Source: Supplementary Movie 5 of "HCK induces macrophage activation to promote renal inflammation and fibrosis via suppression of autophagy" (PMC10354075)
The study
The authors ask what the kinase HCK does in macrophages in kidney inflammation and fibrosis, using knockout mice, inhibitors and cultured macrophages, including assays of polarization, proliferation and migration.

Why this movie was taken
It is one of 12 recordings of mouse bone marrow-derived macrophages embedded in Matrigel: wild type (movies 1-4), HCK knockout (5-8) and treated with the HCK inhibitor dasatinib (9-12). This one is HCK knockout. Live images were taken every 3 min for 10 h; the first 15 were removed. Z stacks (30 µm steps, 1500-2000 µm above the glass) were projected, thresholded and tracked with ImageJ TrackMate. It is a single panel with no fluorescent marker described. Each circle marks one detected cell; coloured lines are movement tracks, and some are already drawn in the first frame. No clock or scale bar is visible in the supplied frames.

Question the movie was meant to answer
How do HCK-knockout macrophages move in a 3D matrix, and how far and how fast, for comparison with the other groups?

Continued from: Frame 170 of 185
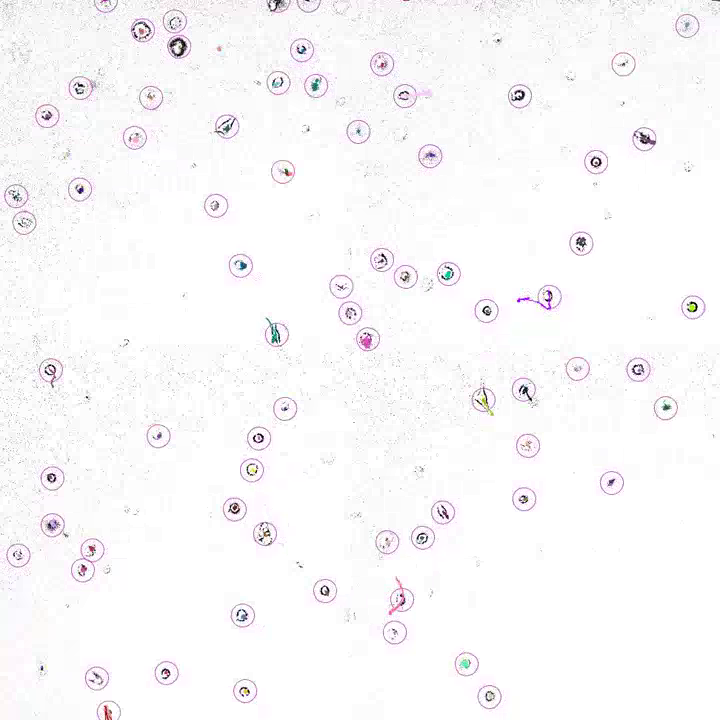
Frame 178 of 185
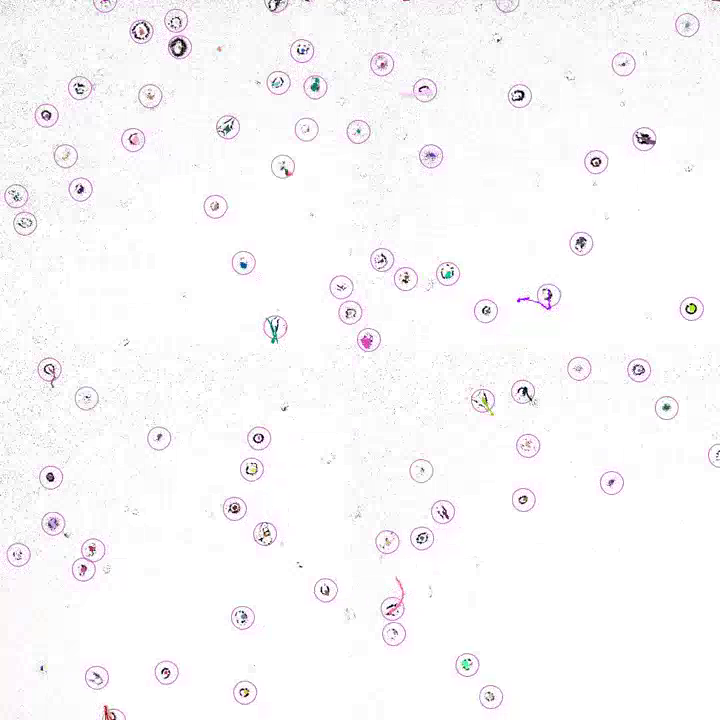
The macrophage on the long curved path completes its round trip. It backs down the path by more than one further rounded-cell diameter, mostly in the first 9 to 12 minutes, then slows close to the lower end where it sat at the start of the recording. A two-way trip within one line suggests a reusable gap, so reaching the upper end probably reflected space or grip rather than lasting polarity.

The spindle-shaped macrophage left of the central group instead continues its renewed advance, creeping about three-quarters of a diameter over about 20 minutes before levelling off. This supports a true change of front, though it too is re-covering old ground. The first cell to polarize still inches along the last leg of its path.

The faint upper body slides more than two diameters in about 15 minutes, then eases slightly back. The upper-left lobed macrophage draws in its thin left process and keeps its opposite point, so that probe probably won no lasting anchorage. Most others stay put: in these HCK-knockout cells, round trips add path length with little net displacement, and only a few slow movers add ground.

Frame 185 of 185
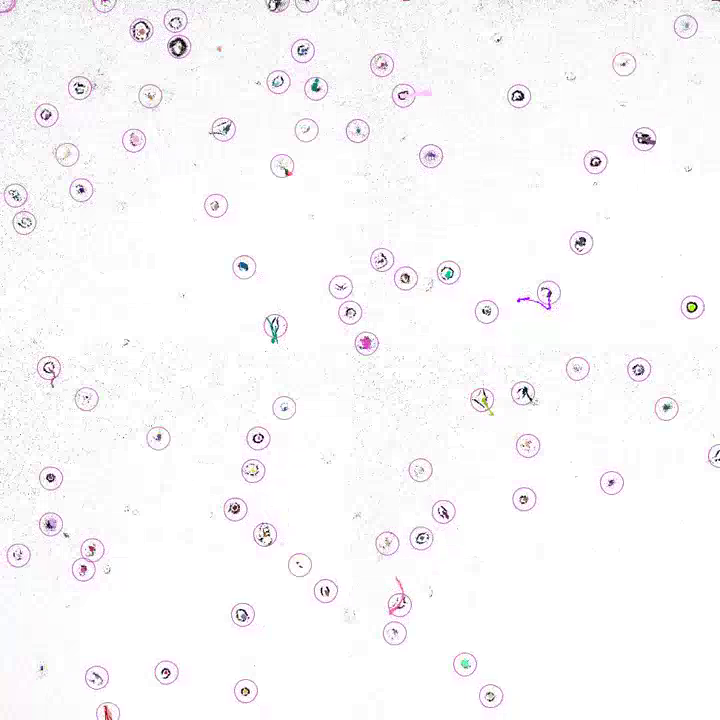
Even in the last 21 minutes the knockout macrophages keep renewing movement over short, familiar routes. The macrophage on the long curved path, which had just completed its round trip, turns and moves back up by about three-quarters of a rounded-cell diameter within some 15 minutes, exposing the lower end of its path. This is probably another attempt at polarizing inside the same gap. The spindle-shaped macrophage left of the central group stays at the position it regained, and the first cell to polarize ends near the tip of its hooked path, still inching onward.

The upper-left lobed macrophage sends out a thin, pointed process away from its body, its centre moving only about half a diameter, so it is probing again after the last retraction. The faint upper body holds for about 6 to 9 minutes, then slides about two diameters within roughly 12 more and stops.

Most others remain in place. Without HCK, protrusion and occasional translocation persist, but lasting displacement is rare; whether that is a deficit depends on the wild-type recordings.

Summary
Macrophages move through dense matrix by pushing out actin protrusions, gripping or squeezing through, and pulling the rear forward. HCK is known to support podosomes and matrix degradation, and mesenchymal migration is reduced in Hck-knockout macrophages while amoeboid migration is not [PMC4594015]. Over about 9.2 h, most of these knockout cells changed shape or jittered within a fraction of a cell diameter. One cell right of centre polarized at about 2 h, fell back, advanced to the hook of its path by about 4.9 h, stood still until nearly 7 h, then crept along the last leg to the end; its net displacement is two and a half to three rounded-cell diameters, the largest of the continuously followed cells. Below it, one cell stepped about one diameter at 2.3 h and kept it, and a round cell became three-pointed and gained about one and a half. The cell on the long curved path climbed until about 7.7 h, then went back nearly to its start by 8.9 h. The spindle-shaped cell reversed repeatedly and ended about one and a half diameters ahead. Protrusion therefore seldom became lasting travel.

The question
Partly answered. HCK-knockout macrophages can polarize and translocate in a 3D matrix, but of 68 cells followed almost throughout, only 6 end more than one rounded-cell diameter from their start and only 9 are ever that far away. Frames 1, 49, 99, 145 and 185 show the lasting advance right of centre; 99-154 and 158-178 show the curved-path round trip. The fastest steps cover more than a diameter in about 9 min. The same simple count gives 7-12% of cells in this and two other knockout recordings, and 1-11% in three wild-type recordings, so no clear deficit in net displacement shows in these six clips. That does not exclude an effect on speed or persistence: it assumes equal scale, image quality and cell density differ, projection hides vertical travel, and intermittent detection can split tracks. Absolute speed cannot be given without a scale.

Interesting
1. The weakly contrasted ring near the top makes about ten round trips along one line of nearly three diameters, spending most of its time at one end, while its neighbours stay still. The curved-path, spindle and upper-centre bodies also retraced their routes. They may reuse gaps, either pre-existing or made by the cells; the ring could instead be loosely held and carried. I am sure of the retracing, unsure of the cause. Imaging fluorescent matrix with an actin reporter, with and without protease inhibitors, would separate these. Such shuttling raises mean speed without adding displacement.

2. One macrophage near the left edge moved slowly about two diameters with few reversals, the straightest course among the travelling cells, while its neighbour hardly shifted. This may be a slow, persistent migration mode, distinct from bursts. Confidence is moderate, with one cell. Full 3D tracking, measuring persistence in all genotypes, would test it.

3. The double-lobed body at upper right repeatedly opened and merged without separating. It could be an adhering pair, a stalled division, early fusion or one lobed cell. Confidence in its identity is low. Nuclear and membrane reporters would decide.

